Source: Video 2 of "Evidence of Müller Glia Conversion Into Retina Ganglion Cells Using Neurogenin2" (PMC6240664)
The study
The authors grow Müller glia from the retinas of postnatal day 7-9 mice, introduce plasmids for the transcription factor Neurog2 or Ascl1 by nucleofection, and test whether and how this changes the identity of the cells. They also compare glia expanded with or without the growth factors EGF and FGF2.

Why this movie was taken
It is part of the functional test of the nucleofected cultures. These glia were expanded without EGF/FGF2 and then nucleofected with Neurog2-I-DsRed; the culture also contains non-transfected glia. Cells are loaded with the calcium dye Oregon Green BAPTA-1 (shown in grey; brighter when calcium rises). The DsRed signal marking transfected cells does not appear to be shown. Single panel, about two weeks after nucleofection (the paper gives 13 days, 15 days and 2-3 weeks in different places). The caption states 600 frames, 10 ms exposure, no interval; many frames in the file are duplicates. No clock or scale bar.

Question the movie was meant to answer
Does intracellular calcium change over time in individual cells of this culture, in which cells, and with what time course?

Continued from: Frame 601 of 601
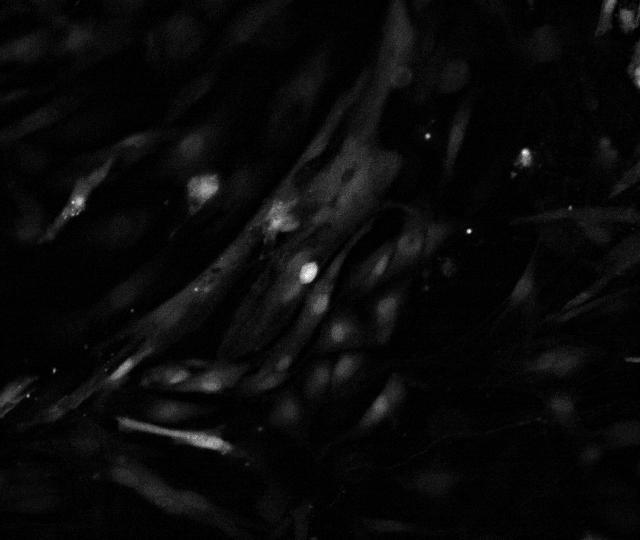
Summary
Müller glia and possible Neurog2-converted cells set cytosolic calcium by balancing entry and ER release against pumping. One small, spindle-shaped cell lodged in gaps in the broad central glia took up calcium abruptly twice, at frames 93-97 and 343-347. Each time its body brightened to almost 30% above its starting level and a smaller swelling on the same line brightened by about 20%, in the same frames. The signal then fell with time constants of about 90-155 frames in the body and 50-70 in the swelling, and a faint line joined the two parts and continued beyond. The glia around it changed by about 1% at most and no wave spread. A second cell, small and slender, above the paired bright ovals, was steady until about frame 250 and then dimmed smoothly by about 30% to frame 601. The long spread glia, cluster, compact body and tapering soma stayed within a few percent; the rounded cell lost about 6% without a step, probably as dye. If the 600 exposures of 10 ms ran back to back, as the caption states, the recording lasts about 6 s.

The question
Yes, calcium changes in individual cells, with two time courses. The embedded cell shows fast rises, within about four frames (about 40 ms nominally), and decays of about 0.5-1.5 s, repeated after about 2.5 s (compare frames 79 and 99, and 341 and 349). This is the form expected of calcium entry through voltage-gated channels during firing, and the induced neuron in the companion recording of cells grown with EGF/FGF2 also rises within a few frames; Müller glial transients in the developing mouse retina last about 3-5 s [PMC4566075]. The slender cell shows only a slow fall (frames 247 to 601), compatible with a glial change. The movie answers the question partly: without DsRed it cannot show that the fast cell was transfected or converted, and a surviving retinal neuron is possible. The silent cells may still be excitable, and 6 s is too short to exclude infrequent glial events. If some of the file's frames are repeats, real times would differ.

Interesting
1. The embedded cell's swelling recovers faster than its body in both events. A thin process, with more membrane for its volume, would clear calcium sooner; confidence is moderate. Filling the cell with a morphological dye and recording its voltage while imaging would show whether the swelling is a neurite and whether each event is one spike or a burst; tetrodotoxin and calcium-channel block would test the mechanism.

2. The slender cell above the paired ovals dims by about 30% while the ovals beside it change only slightly. It could be the falling phase of a slow glial calcium change, or dye leak or a change in height; confidence in calcium is moderate. A ratiometric dye and a recording lasting minutes would separate these, and an IP3-receptor blocker would test ER release.

3. A long, thin, beaded process below the cluster can be followed to the edge of a small soma, with a similar fibre on its far side (frames 181 and 349). It could be a neurite or a fine glial extension, arising there or passing by; it shows no calcium change. DsRed imaging with βIII-tubulin and glial staining would test this.

